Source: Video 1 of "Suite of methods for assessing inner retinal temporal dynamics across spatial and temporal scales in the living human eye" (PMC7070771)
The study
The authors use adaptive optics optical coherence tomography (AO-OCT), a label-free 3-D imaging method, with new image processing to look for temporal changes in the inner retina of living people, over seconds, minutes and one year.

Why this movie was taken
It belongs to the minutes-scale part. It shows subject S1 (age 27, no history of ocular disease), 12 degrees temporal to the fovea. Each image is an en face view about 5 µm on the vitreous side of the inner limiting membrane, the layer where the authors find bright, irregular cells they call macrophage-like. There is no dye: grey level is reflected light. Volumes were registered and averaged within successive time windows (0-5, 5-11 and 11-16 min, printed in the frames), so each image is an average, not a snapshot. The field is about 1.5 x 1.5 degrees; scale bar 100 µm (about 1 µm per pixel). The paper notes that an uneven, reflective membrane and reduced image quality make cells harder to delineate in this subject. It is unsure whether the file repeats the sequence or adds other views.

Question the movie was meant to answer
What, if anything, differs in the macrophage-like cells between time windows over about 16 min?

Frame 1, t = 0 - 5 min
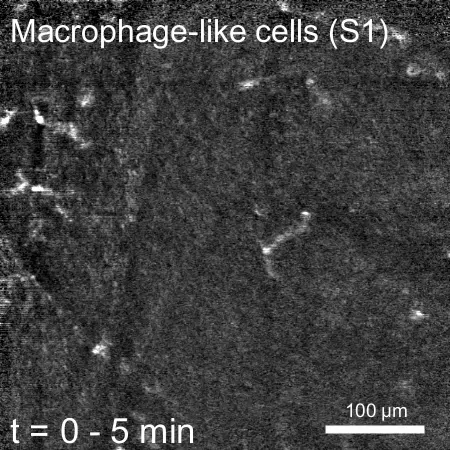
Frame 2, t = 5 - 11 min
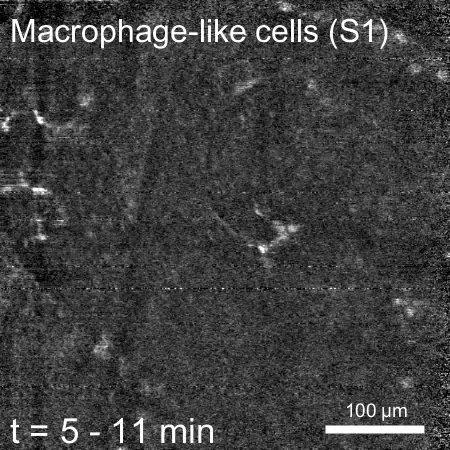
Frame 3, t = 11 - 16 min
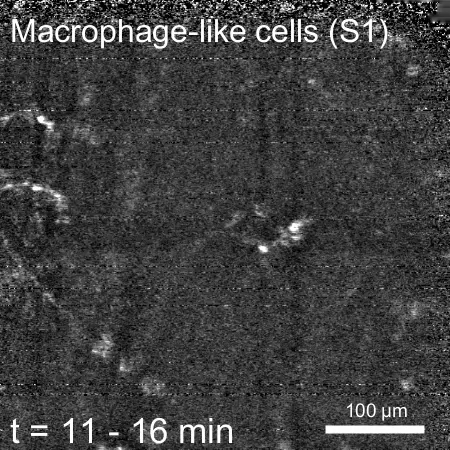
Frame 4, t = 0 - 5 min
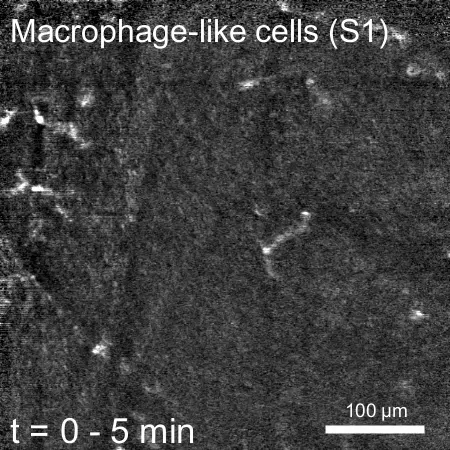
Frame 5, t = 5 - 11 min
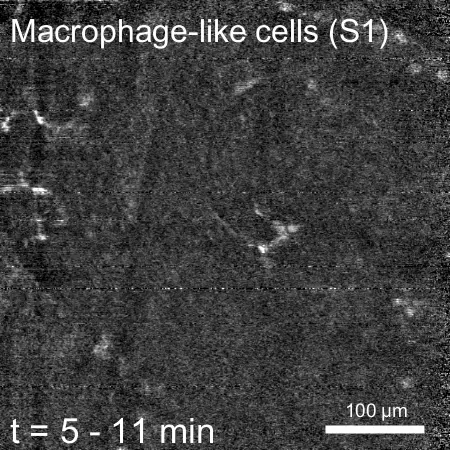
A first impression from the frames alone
The long arm changes from slender to forked to a clump larger than the presumed soma, while the bend stays fixed. Seen: the arm is thin with a small bright tip at 0-5 min, thicker and forked at 5-11 min, and ends in an uneven, multi-spot clump about 16 µm across at 11-16 min. The roughly 10 µm bend moves only 3-4 µm and does not shrink. Known: surveying macrophages usually extend and retract thin processes. A terminal mass larger than the body is less expected. Inference: cytoplasm or organelles may be collecting in one arm, the arm may be folding or ruffling, ingested material may be held there, or a second cell may have joined. The true soma might also be the clump and the bend only a branch node. A depth tilt cannot be excluded, but it would have to thicken one arm beside an unchanged bend.

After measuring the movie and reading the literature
A cell arm gathers into a bright clump
Over 16 minutes, one immune-like cell on a living human retina reshaped a long thin arm into a bright patch larger than its nearly fixed bright centre, and three or four of nine measured cells in two people showed similar broadening, so it is probably ordinary arm remodelling, though depth was not tested.

The test that would settle this, looking above and below the displayed plane, cannot be done with these files. What follows is firm on appearance and cautious on cause.

Bright, branched cells lie just in front of the human retina and are thought to be hyalocytes, the vitreous's resident macrophages. The first reader saw one cell's arm turn from slender, to forked, to a clump bigger than its presumed body, while that body stayed put.

The pixels bear this out for that one cell. The file is three images in a loop. The bright bend keeps a half-maximum area of 49, 48 and 51 µm², while the brightest arm spot grows from 23 to 55 to 99 µm² and the arm's light rises 2.3-fold. The clump covers 2.7 times the bend's area at the same threshold. Empty field gave far less signal, and background is constant. The bend shifts about 4.5 µm once, then rests.

Is it unusual? One automatic measurement was applied to nine cells in two people. A broad patch grew from smaller than the bright centre to over twice its area in three cells at the stricter threshold and four at the looser one. Five or six did not show it. Patches more than halved between some windows in four cells. One apparent reversal by eye, in subject S2, was not upheld by this measurement. So the behaviour is shared by some cells but is not a rule, and the named clump was never seen to disperse. Ordinary remodelling of an exploring arm, flattened onto one plane, is the simplest account.

Two limits matter. Each image averages, by inference, five to seven brief recordings over about five minutes. A waving thin arm would smear into spots, but averaging cannot raise total light. Also, one plane is shown, with 4.7 µm axial resolution and an uneven membrane; other cells brightened or dimmed several-fold, so arm entering the plane may supply some of the light.

Bolder readings lack support. Cytoplasm leaving the body predicts a dimmer bend; it did not dim, though clipping weakens that test. Swallowed material or a second cell has no positive evidence. A session image keeps the bend brightest, which fits a persistent centre but does not prove a soma.

The paper prints these panels in Fig 5c and reports moving somas and processes, without describing the clump. A review reports human hyalocyte projections extending and retracting over minutes. What is left as new is the measured shape change and its count. The most relevant primary paper could not be opened.

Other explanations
1. Tilt or depth change bringing existing arm into the plane (about 15%). FOR: axial resolution 4.7 µm and uneven ILM; other S1 cells changed light several-fold in opposite directions (27k to 7k; 3.7k to 13.5k). AGAINST: bend and satellite spot stay visible and a whole-field tilt does not explain a fork. A local arm tilt is not excluded.
2. Multiple exposure of a moving thin arm as main cause (about 12%). FOR: 15-20 videos of 11-12 volumes, 45 ± 25 s apart, so by inference about 5-7 brief recordings per window; Fig 5d shows high speckle contrast along the arm. AGAINST: averaging cannot raise mean light, yet arm flux rises 2.3x and the main spot is clipped.
3. Ingested or accumulated material (about 4%). No specific evidence; not testable here.
4. A second cell joining (about 3%). No approaching body visible in three frames.
5. Clump is the true soma, or soma moved into it (about 1%). Bend keeps its size; no comparable body in the window-1 arm.
6. Noise, compression or gain (under 1%): nulls and constant bend and background.

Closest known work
Nearest opened: PMC7070771 (source; passages and figures): same cell and images, motion of somas and processes reported. Left as new: only the measured growth of a broad arm patch beside a constant centre, and its count of 3-4 of 9 cells.
PMC11377362 (hyalocyte review; passages read): human hyalocyte projections extend and retract over minutes; cell bodies change shape and move in bursts (0.23 ± 0.29 µm/min, maximum 2.0), citing Migacz 2022. No terminal mass in passages read.
PMC7556865 (mouse, label-free; passages read): process remodelling and retraction in resident myeloid cells. Different species and optics.
PMC3026789 (mouse retinal microglia explants; passages read): moving processes with fixed somas.
PMC9329361 (passages read): clinical OCT, not minute-scale.
Not readable: PMC8973177 (Migacz 2022), PMC9831111. Hammer et al. 2020 (PNAS) did not come up in search. These are the likeliest places for a closer description.

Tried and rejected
Light moving from the lower process into the arm at constant total: box sums looked constant (28.5k, 26.8k, 29.7k), but thresholded totals with local background rise (37.9k, 42.0k, 56.1k); not supported.
Clean tuft-to-arm reversal in S2 A: seen by eye and in thickness, not upheld by the patch test; dropped as a main argument.
Patch growth as a general rule: 5-6 of 9 cells lack it.
Global gain and drift: background and bend constant, most residuals small.
Frames 13-15 as extra data: blends.
Video 3 as an independent repeat: same session.
Searches for a terminal mass in hyalocytes or bulbous microglial tips returned no matching titles or openings.

